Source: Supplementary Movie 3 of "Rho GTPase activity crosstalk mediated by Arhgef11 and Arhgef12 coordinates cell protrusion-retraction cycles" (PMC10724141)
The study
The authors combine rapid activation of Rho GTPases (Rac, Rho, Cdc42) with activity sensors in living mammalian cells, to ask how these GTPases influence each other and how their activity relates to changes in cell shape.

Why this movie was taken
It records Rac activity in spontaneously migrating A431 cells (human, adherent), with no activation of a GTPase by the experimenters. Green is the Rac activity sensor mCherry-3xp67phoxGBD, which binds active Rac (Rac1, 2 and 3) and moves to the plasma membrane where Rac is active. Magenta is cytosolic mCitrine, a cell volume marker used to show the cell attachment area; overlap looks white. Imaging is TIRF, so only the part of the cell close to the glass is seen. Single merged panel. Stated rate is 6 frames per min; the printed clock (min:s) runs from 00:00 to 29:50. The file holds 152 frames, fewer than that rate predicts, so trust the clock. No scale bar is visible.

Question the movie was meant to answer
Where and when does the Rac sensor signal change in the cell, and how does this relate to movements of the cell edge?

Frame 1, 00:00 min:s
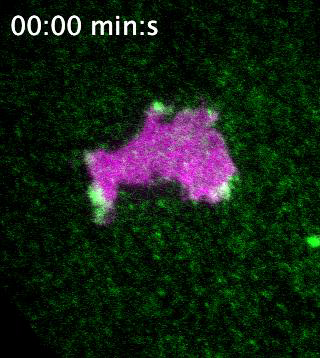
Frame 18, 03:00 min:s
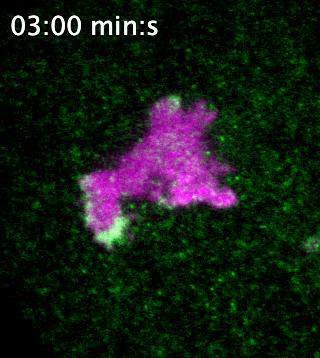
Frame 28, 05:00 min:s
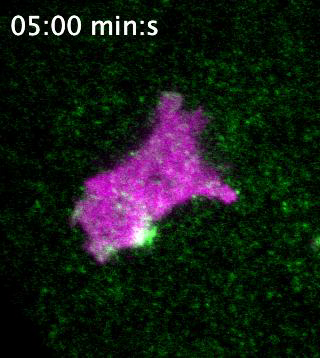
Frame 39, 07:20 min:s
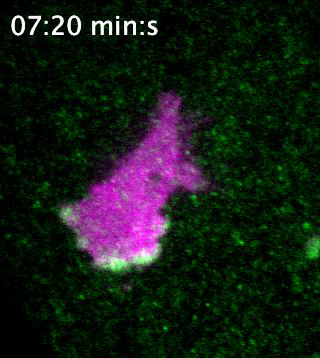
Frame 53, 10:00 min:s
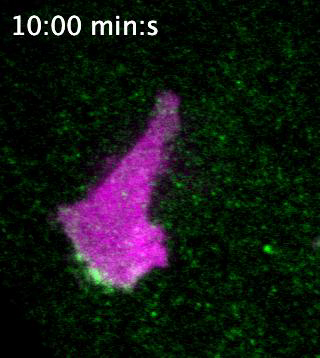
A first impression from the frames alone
Interior Rac flare lies on the seam of a just-closed bay. Notes 3 and the summary treat the 05:30 interior patch as unplaced. In the close-ups it sits almost exactly where the innermost corner of the bay was at 03:00-03:50, before Rac-rich margins on both sides met and filled it. Weak speckled sensor remains there at 04:40-05:00, then a compact patch is bright at 05:40 and gone by 06:30. Inference: the closing margins leave a membrane fold, trapped ruffle or enclosed fluid pocket (macropinosome-like) that re-fires or retains Rac about a minute after closure. This would be a local Rac event set by the geometry of self-contact rather than by an outer edge. A431 cells are known to ruffle and macropinocytose, but no vesicle or fold is resolved here. One event, so coincidence is possible.

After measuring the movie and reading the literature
Brief Rac flare where a cell notch closed
In one crawling cell, about a minute after two active edges closed a notch between them, a spot of Rac signal about 4 µm wide flared for under a minute at the notch's inner end, but this was one event, and most other interior Rac patches had no closed notch beneath them.

What could not be settled comes first. Whether closing a notch causes a Rac flare needs many closures, and markers for membrane and fluid. Here there is one examined closure in one cell, no such marker, and a placement test that came out non-significant.

Early in the movie this A431 cell has a deep bay between a long left projection and its body. Rac-rich margins on both sides advance and meet between about 03:20 and 04:30. The first reader saw a spot of sensor inside the cell afterwards, at the bay's former inner end. The spot is there. It peaks at 05:30, is about 4 µm across (pixel size inferred), and lies about 37 pixels inside the nearest edge. Its green signal falls to 95 at 04:50, doubles to 193 at 05:20, peaks at 220 and is down to 74 at 06:20. No other interior window exceeded 144 at the peak. The cytosolic marker barely changes, so a focus change does not explain it; extra membrane is not excluded.

The location also holds. The footprint was mostly dim in the marker while the bay was open, and it contains 37 of the 41 pixels of the last remnant to fill there. Marker brightness reaches that of its surroundings in the frame in which the flare starts.

The causal claim does not follow. A random interior disc overlaps late-filled ground at least as well 9-18% of the time. Two other late-filled parts of the same bay did not flare as patches, and groove depth does not predict the signal. Of 10 isolated interior tracks in the two Rac movies, only this flare had a measured earlier gap: 1 of 7 here and 0 of 3 in Movie 4. That speaks against a general seam rule, although the count is rough. One more Movie 4 patch may follow a filled notch, by eye only. No fold or vesicle is resolved.

I favour a short ventral Rac burst in newly attached lamella, probably linked to this seam (about 45%); an ordinary interior patch placed by chance comes close behind (35%), then a macropinocytic event (13%).

The paper measures Rac within about 3 µm of the edge; Fig. 4 and the text and supplements searched do not report this flare, though Supplementary Figs. 4-5 were not viewed as images. The nearest known result I opened is that colliding ruffles seal into macropinosomes with PI3K activity peaking afterwards. Active Rac on maturing cups and WAVE at closing holes are also known. What is left as new is a single Rac flare at one cell's own closed bay.

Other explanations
1. Interior Rac patch of the kind these cells make anyway, on the seam by coincidence (about 35%). For: 9 of 10 isolated interior tracks had no measured earlier gap; off-seam stripes in Movie 4; overlap odds 9-18%. Against: this is the highest-contrast deep flare in the readable part of the main-movie list, and its start coincides with filling of the last remnant.
2. Macropinosome or trapped ruffle formed by colliding margins (about 13%). For: colliding ruffles make most macropinosomes in macrophages and PI3K activity peaks after sealing; active-Rac probe accumulates on maturing cups. Against: no ring or vesicle resolved; no stable magenta void during the flare; a solid patch about 4 µm wide is large for one vesicle. Untested: no fluid marker.
3. Membrane folding, or membrane entering the evanescent field, without Rac activation (about 5%). For: no membrane marker; magenta rises 11% at onset. Against: sensor doubles then falls by two thirds at constant magenta. Local extra membrane with unchanged cytosol remains possible.
4. Codec, drift or debris artefact (<2%). The flare rises and falls smoothly over at least 5 frames, and the left cell margin is fixed.

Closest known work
Nearest opened: PMC8355319 (passages read). In macrophages about 88% of macropinosomes form when ruffles collide, and PI3K activity peaks at the ruffle base after sealing. Same: a delayed signal after membranes meet. Differs: PI3K probe, macrophages, 3D dorsal ruffles, vesicles seen. Left as new: only that active-Rac sensor flared on the ventral side at the inner end of one closed lamellipodial bay.
PMC8236918 (passages read): RAC1 and the active-Rac PBD probe accumulate transiently on maturing macropinocytic cups. Differs: HEK293T, resolved cups, no lamellipodial bay.
PMC8185649 (passages read): WAVE complex enriches at closing transcellular holes, more at small ones. Differs: WAVE, endothelium, during rather than about a minute after closure.
PMC4370635 (abstract only): Rac1/WAVE-dependent ventral actin rosettes; no closure.
PMC9012786 (abstract only): A431 cells macropinocytose after EGF; plausibility only.
Three self-contact or interior-pulse searches returned no paper on a Rac flare at a cell's own closed bay; coverage is open-access titles and abstracts only.

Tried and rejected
- Groove depth as a pixelwise predictor of the flare: no useful relation (r = -0.2).
- Significance of the seam overlap: random discs match it 9-18% of the time.
- Detectors for interior flares: the strict version finds the flare but also margin events, and checks only four earlier times per track (4, 8 and 12 frames before, and onset). The loose version gives many small noise tracks, wrongly extends this flare's track to frame 96, and its Movie 4 output was cut off; a check produced no output. So the 1 of 10 is a rough count, not a rate.
- Repeats at Movie 4 notches: inspected by eye; one possible, not measured.
- Image artefact or focus: rejected from the two-channel trace.

